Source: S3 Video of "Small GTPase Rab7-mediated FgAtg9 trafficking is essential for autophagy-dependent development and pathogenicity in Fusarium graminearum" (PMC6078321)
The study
The authors study Atg9, a multispanning membrane protein of the autophagy machinery, in the wheat head blight fungus Fusarium graminearum. They use live-cell imaging, gene deletion and biochemistry to ask where the protein (FgAtg9) is in the cell, how it is transported and what it does.

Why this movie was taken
It is one of a set of drug treatments on freshly harvested mycelia. Here the mycelium was treated with Latrunculin A, an inhibitor of the actin cytoskeleton (10 µM final concentration); companion movies show DMSO (solvent control) and nocodazole (microtubule-destabilising agent). Green is GFP fused to the N-terminus of FgAtg9, expressed from the ToxA promoter; the strain background is presumably wild-type PH-1. Single panel showing a stretch of one hypha, on a laser scanning confocal microscope; the faint grey background is not explained. 60 frames, about 1 s apart; the printed clock runs from 0.180 s to 58.308 s. Scale bar 5 µm. The time between adding the drug and filming is not stated.

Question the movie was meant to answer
How is the GFP-FgAtg9 signal distributed, and how does it behave over about one minute, in a hypha treated with Latrunculin A?

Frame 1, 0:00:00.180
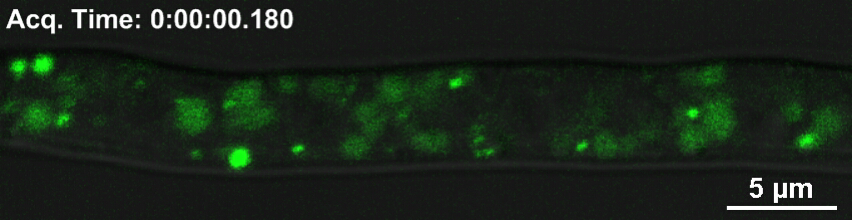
This hypha of *Fusarium graminearum*, a tubular cell about 4.5 µm wide, carries GFP-FgAtg9, a membrane-spanning autophagy protein. In yeast, Atg9 resides mainly on small, Golgi-derived vesicles, some of which seed the autophagosome membrane, and it also acts as a lipid scramblase. These carriers must be delivered and recycled: yeast Atg9 trafficking depends partly on actin, whereas filamentous fungi move many organelles over long distances on microtubules by kinesin and dynein. Latrunculin A sequesters actin monomers so that filaments disassemble; Atg9 motion that persists would point to another transport system, if the drug has acted, which no actin marker here confirms.

At the start, FgAtg9 occupies two kinds of compartment. Compact bright puncta, mostly about 0.5 µm and some near 1 µm, are scattered along the hypha, many near the cell cortex. The smallest could be single carriers blurred to the optical limit; the largest are probably clusters or larger membrane structures. Dimmer, rounded bodies 1–2 µm across are filled rather than rimmed, so they are probably vacuoles containing delivered GFP, although autofluorescence is possible. The cytosol between them is nearly dark, so the reporter remains largely compartment-bound. A single frame cannot show whether any puncta are moving.

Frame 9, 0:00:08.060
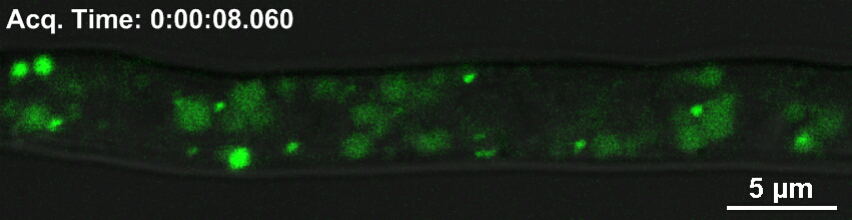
Over these 8 s the FgAtg9 compartments mostly jostle in place. Small puncta wander a few tenths of a micrometre, and none can be followed on a run of several micrometres. The upper cortical punctum shifts about 0.6 µm along the hypha, most of it by 4–5 s, and then stays put. Another, at the edge of a vacuole-like body, drifts into the gap beside its neighbour and becomes brighter. A punctum beside a third body spreads into a dim patch in two separate frames, near 4 and 6 s, and sharpens again each time while edging closer to that body. This fits a small carrier bobbing out of the thin optical section better than loss of the protein.

The largest puncta and the dim bodies barely move. The small puncta are therefore probably tethered or hemmed in by crowded organelles, with thermal motion or brief motor pulls giving the small shifts. Sampling once per second could still miss dim, fast carriers, but the companion DMSO hypha, filmed at the same rate, does show bright puncta stepping more than 0.5 µm between frames. The confinement here is therefore not just a sampling effect, although one hypha per treatment cannot prove that actin loss causes it.

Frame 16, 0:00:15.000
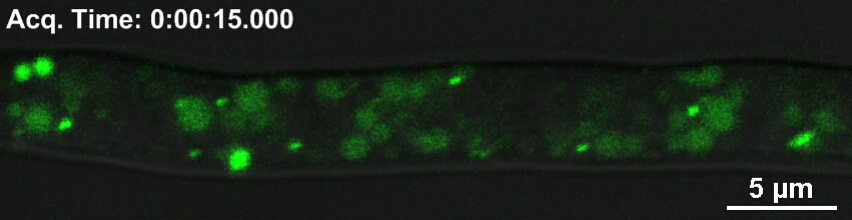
Most FgAtg9 compartments stay confined, and the two small puncta that now creep are going back to where they began. The upper cortical punctum, which had shifted along the hypha in the first seconds, holds until about 10 s and then returns roughly 0.6 µm to its starting position. The punctum beside the vacuole-like body had edged toward that body until about 8–10 s; it now moves about 0.5 µm away again, while the body itself shifts less, so hyphal drift alone cannot explain it. Both average about 0.1 µm/s, far slower than typical motor-driven runs in filamentous fungi. Out-and-back movement over half a micrometre favours a carrier held within a small domain, by a tether or by surrounding organelles, over sustained transport, though brief motor pulls remain possible.

The two large neighbouring puncta move slightly closer but remain separate, so there is no visible fusion. One punctum alternates between rounded and elongated, ending about 1 µm long; it could be a short tubule or two carriers side by side. Near the lower cortex, the inner of two weak spots loses its sharp signal by about 10 s, probably by leaving focus, while its elongated partner at the cortex persists. The large punctum and vacuole-like bodies largely persist, giving no sign of FgAtg9 redistribution.

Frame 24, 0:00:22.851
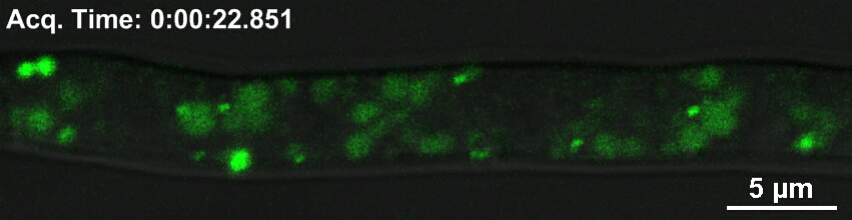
FgAtg9 carriers still show no long runs, but several small ones appear to slip through the depth of the hypha and one punctum comes apart. Near the lower cortex, a single compact punctum loosens at about 17 s and by 20–23 s has become two weak spots about 0.4–0.5 µm apart, one sharp and one diffuse. Two carriers that had been stacked or touching, now at different depths, would explain this; fission of one structure would look the same.

The punctum beside one vacuole-like body keeps its sharp outline until about 18 s, then becomes a broader, dimmer patch by 20 s and settles roughly 0.4 µm nearer the cortex. Blurring with little sideways travel best fits a carrier leaving the focal plane, although a cluster loosening into separate vesicles would look similar. The upper cortical punctum dims at 17–18 s and then recovers. Meanwhile, a small punctum sharpens at the edge of another vacuole-like body by 18 s and stays there, so bleaching alone cannot explain the changes.

The two large neighbours now touch but remain distinct, possibly tethered or simply packed together. The elongated punctum rounds up, as it did earlier. The vacuole-like bodies shift and change outline slightly, so some organelle movement persists, whether thermal or motor-driven.

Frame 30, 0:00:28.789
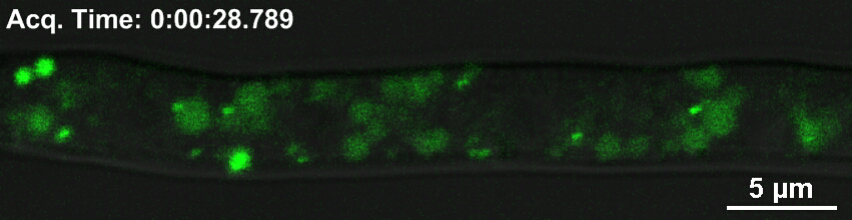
FgAtg9 compartments continue to rearrange locally, and the two large cortical puncta show that they are separate bodies. The outer one swings about 0.3 µm inward over roughly 6 s, so the pair pivots and their centres move slightly apart, from about 0.9 to 1.0 µm. They have not fused; a loose tether or simple contact would both fit. The two weak spots that came from one punctum near the lower cortex also stay apart, now by about 0.6 µm.

The punctum that had blurred beside a vacuole-like body sharpens again, with one dimmer frame near 27 s. This recovery favours the earlier idea that the carrier moved out of focus over a cluster dispersing for good.

At the far end of this stretch, a bright punctum on another dim body fades progressively after about 24 s, leaving diffuse signal there. It probably slid out of focus, though loosening or merging with that body cannot be excluded. Other puncta stay bright, so general bleaching is unlikely. Still no carrier makes a resolvable long run.

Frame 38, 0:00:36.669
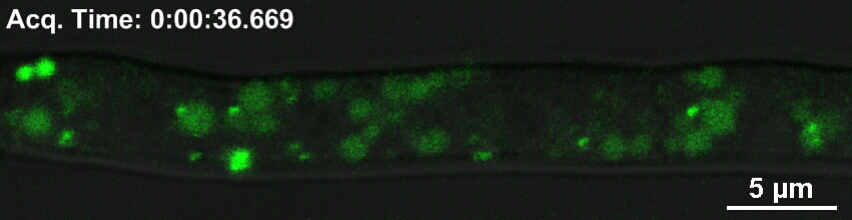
One FgAtg9 carrier now passes from one vacuole-like body to the next. Near the upper cortex, a small dim punctum appears at the edge of a rounded body at about 30 s, stretches away from it, separates by about 34 s and reaches the neighbouring body by about 37 s. It covers roughly 0.9 µm at about 0.13 µm/s, always in the same direction. Such persistence could come from slow motor pulling or a connecting membrane strand, but diffusion along the edges of crowded organelles could also produce it.

Other carriers bob in depth near their sites. On the dim body at the far end, signal dips once more near 32 s and a sharp spot then appears about 0.6 µm from where the earlier one faded. It could be the same carrier returning to focus or a different one. The punctum beside the vacuole-like body near the large pair blurs again from about 32 s and partly resharpens by 37 s. The upper cortical punctum fades between 30 and 34 s and has not returned.

Near the lower cortex, the weak inner spot seen in the first seconds returns at 30–31 s and again, briefly, near 35 s, so it recurs at one site and need not be a fast passing carrier. The large pair varies between about 0.8 and 1.0 µm apart without fusing, so the earlier pivot was probably part of this jostling.

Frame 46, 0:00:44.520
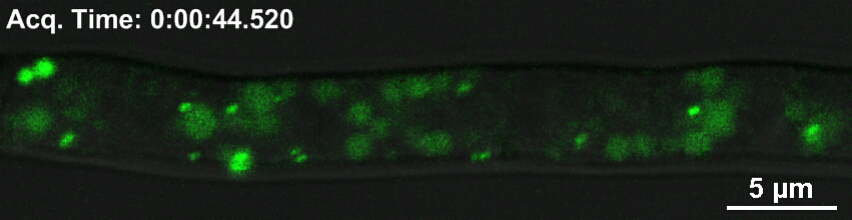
The carrier that crossed between vacuole-like bodies does not stop at the second one. It keeps close to that body's edge and creeps another 0.7 µm or so in the same direction, making about 1.6 µm in 15 s at roughly 0.1 µm/s. That is the longest one-way movement so far, yet about ten times slower than typical motor-driven runs in fungi. Another punctum slides about 0.4 µm around the edge of its own body. Both suggest attachment or confinement at organelle surfaces rather than mixing with the contents.

Beside the vacuole-like body near the large pair, the punctum spreads into a dim patch at about 38 s, then tightens progressively and is sharp again by 43 s, within a few tenths of a micrometre of its earlier position. This repeated recovery strengthens the case for a loosely held carrier bobbing in depth.

At the upper cortex, a sharp, briefly elongated punctum appears at about 40 s, nearly disappears in the next frame, then returns nearby and remains. It could be the carrier lost there after 30 s, so that loss need not mean fusion or degradation, although its identity is uncertain.

The two spots split from one punctum near the lower cortex draw back to about 0.4 µm. The large pair closes to about 0.8 µm and separates slightly. No long, fast run is resolved.

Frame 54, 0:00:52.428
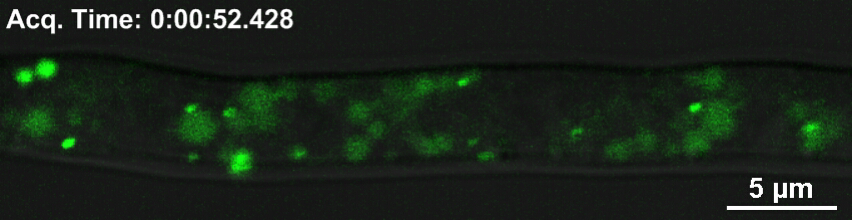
FgAtg9 carriers keep up the same confined motion. The upper cortical punctum edges along the hypha until about 49 s and then returns roughly 0.6 µm within two seconds, repeating faster the out-and-back movement seen there in the first 16 s, if it is the same carrier. This fits a tethered or caged carrier better than sustained transport, although brief opposing motor pulls are possible.

The punctum at the edge of its vacuole-like body goes on around the surface by a further 0.3–0.4 µm and ends on the side facing the hyphal midline, while the body shifts by about 0.3 µm. It stays in contact throughout, so it is probably attached; sliding over the surface or being carried round as the body turns would both fit.

The punctum beside the vacuole-like body near the large pair spreads again at about 45 s. It is sharp by 47 s and stays bright through 52 s, its longest focused spell since the blurring began.

The large pair closes to about 0.8 µm near 48 s, then parts to about 1.1 µm with a dark gap between them, further weakening any case for fusion. By contrast, the split spots near the lower cortex have drawn together into one patch by about 49 s, which may be overlap. Farther along that cortex, the recurring inner spot comes back into view after about 50 s beside its persistent cortical partner, about 0.8–0.9 µm away.

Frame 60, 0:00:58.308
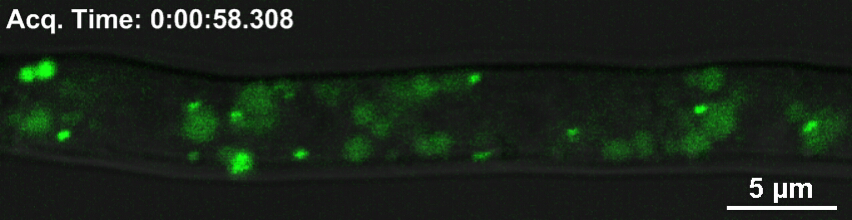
FgAtg9 carriers end the minute as they began, moving over tenths of a micrometre around local sites. Near the lower cortex, the two spots that had split from one punctum at about 17 s now form a single compact, bright punctum again, about as bright as at the start. Two carriers held together and realigned in depth would explain both events; coalescence after fission cannot be excluded without finer resolution.

The upper cortical punctum holds almost still until about 55 s, then moves roughly 0.5 µm along the hypha, again in the direction it had taken before its reversal. This back-and-forth favours a loosely tethered or caged carrier, although brief opposing motor pulls remain possible. The punctum beside the vacuole-like body near the large pair stays in focus and creeps about 0.4 µm, below 0.1 µm/s. The recurring inner spot near the lower cortex leaves view by about 55 s, while its cortical partner persists.

The large pair closes from about 1.0 to 0.8 µm and touches, but two peaks remain.

With no resolved long run and the vacuole-like bodies still present, FgAtg9 distribution is stable over this minute. In the DMSO companion, puncta took about twice as long a step each second and changed places more, so movement here is reduced in this comparison. One hypha per treatment leaves the role of actin suggestive, not proven.

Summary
Atg9 is a membrane protein that, in yeast, travels on small vesicles and helps start autophagosomes. In this hypha, GFP-FgAtg9 sits in bright puncta, many of them cortical, and in dim, filled bodies that are probably vacuoles. The cytosol stays nearly dark.

Throughout the minute the carriers jostle by tenths of a micrometre and often go back where they came from. At the upper cortex a punctum shifts about 0.6 µm in the first seconds and returns by 16 s; it fades after 30 s, and one reappears nearby at 40 s, reverses by about 0.6 µm near 50 s, then moves outward again after 55 s. Others blur and resharpen near the same site, one beside a vacuole-like body at about 4, 6, 20, 32, 38 and 45 s, as expected of carriers bobbing through the optical section. Near the lower cortex one punctum splits into two spots at about 17 s that reunite by about 57 s. Two large neighbouring puncta close and part between about 0.8 and 1.1 µm without fusing. The longest one-way movement is a dim punctum that passes from one vacuole-like body to the next and along its edge, about 1.6 µm between 30 and 45 s, at roughly 0.1 µm/s. Loose tethering or caging probably explains most of this motion, with brief motor pulls possible.

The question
In this Latrunculin A-treated hypha, FgAtg9 is punctate, with weaker signal in vacuole-like bodies. Its puncta remain mobile but mostly locally, with no resolved run of several micrometres. The frames at 0.18, 15.0, 28.8, 44.5 and 58.3 s show the stable distribution; those between about 30 and 45 s show the slow transfer, and those between about 47 and 58 s the back-and-forth movement.

Compared with the companion movies at the same frame rate, these puncta are the least mobile. Their typical one-second step is about 0.09 µm, against about 0.2 µm in DMSO and 0.14 µm in nocodazole. In tracks of at least eight frames, steps above 0.5 µm are absent here, but make up about 8% of steps in DMSO and 5% in nocodazole. The pattern of puncta also changes much more within a minute in DMSO. This fits a role for actin in moving FgAtg9, and in growing yeast, disrupting actin stops Atg9 reaching the autophagosome-forming site (PMC5045159). It is not proof: each treatment is one hypha, there is no view before treatment, no actin marker and no stated drug exposure, and dim, fast carriers could be missed.

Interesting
First, several puncta stay at or over vacuole-like bodies; one slid around an edge between about 41 and 51 s and another moved from one body to the next. They could be attached to the vacuole surface, perhaps at autophagosome-forming sites. Confidence is moderate for the association and low for its function. Imaging FgAtg9 with Atg8 and a vacuolar membrane marker in three dimensions would test this.

Second, the large pair stays together but distinct for the whole minute, while a smaller punctum splits and reunites. These could be tethered membranes or clusters packed side by side. In yeast, Atg9 vesicles appear as diffusing puncta, and immobile puncta represent Golgi or endosomes (PMC13534743), so the steadiest puncta here may be such reservoirs. Confidence is high that the large pair did not fuse, low for a tether. Golgi and endosome markers and super-resolution would help, as would native-promoter expression, since the ToxA promoter may cause clustering.

Third, the dim bodies are filled rather than rimmed. Autophagy may have carried FgAtg9-bearing membrane into the vacuole, leaving GFP after digestion. Confidence is moderate, because autofluorescence remains possible. An untagged strain, CMAC staining, a free-GFP immunoblot and an autophagy-deficient mutant would separate these.

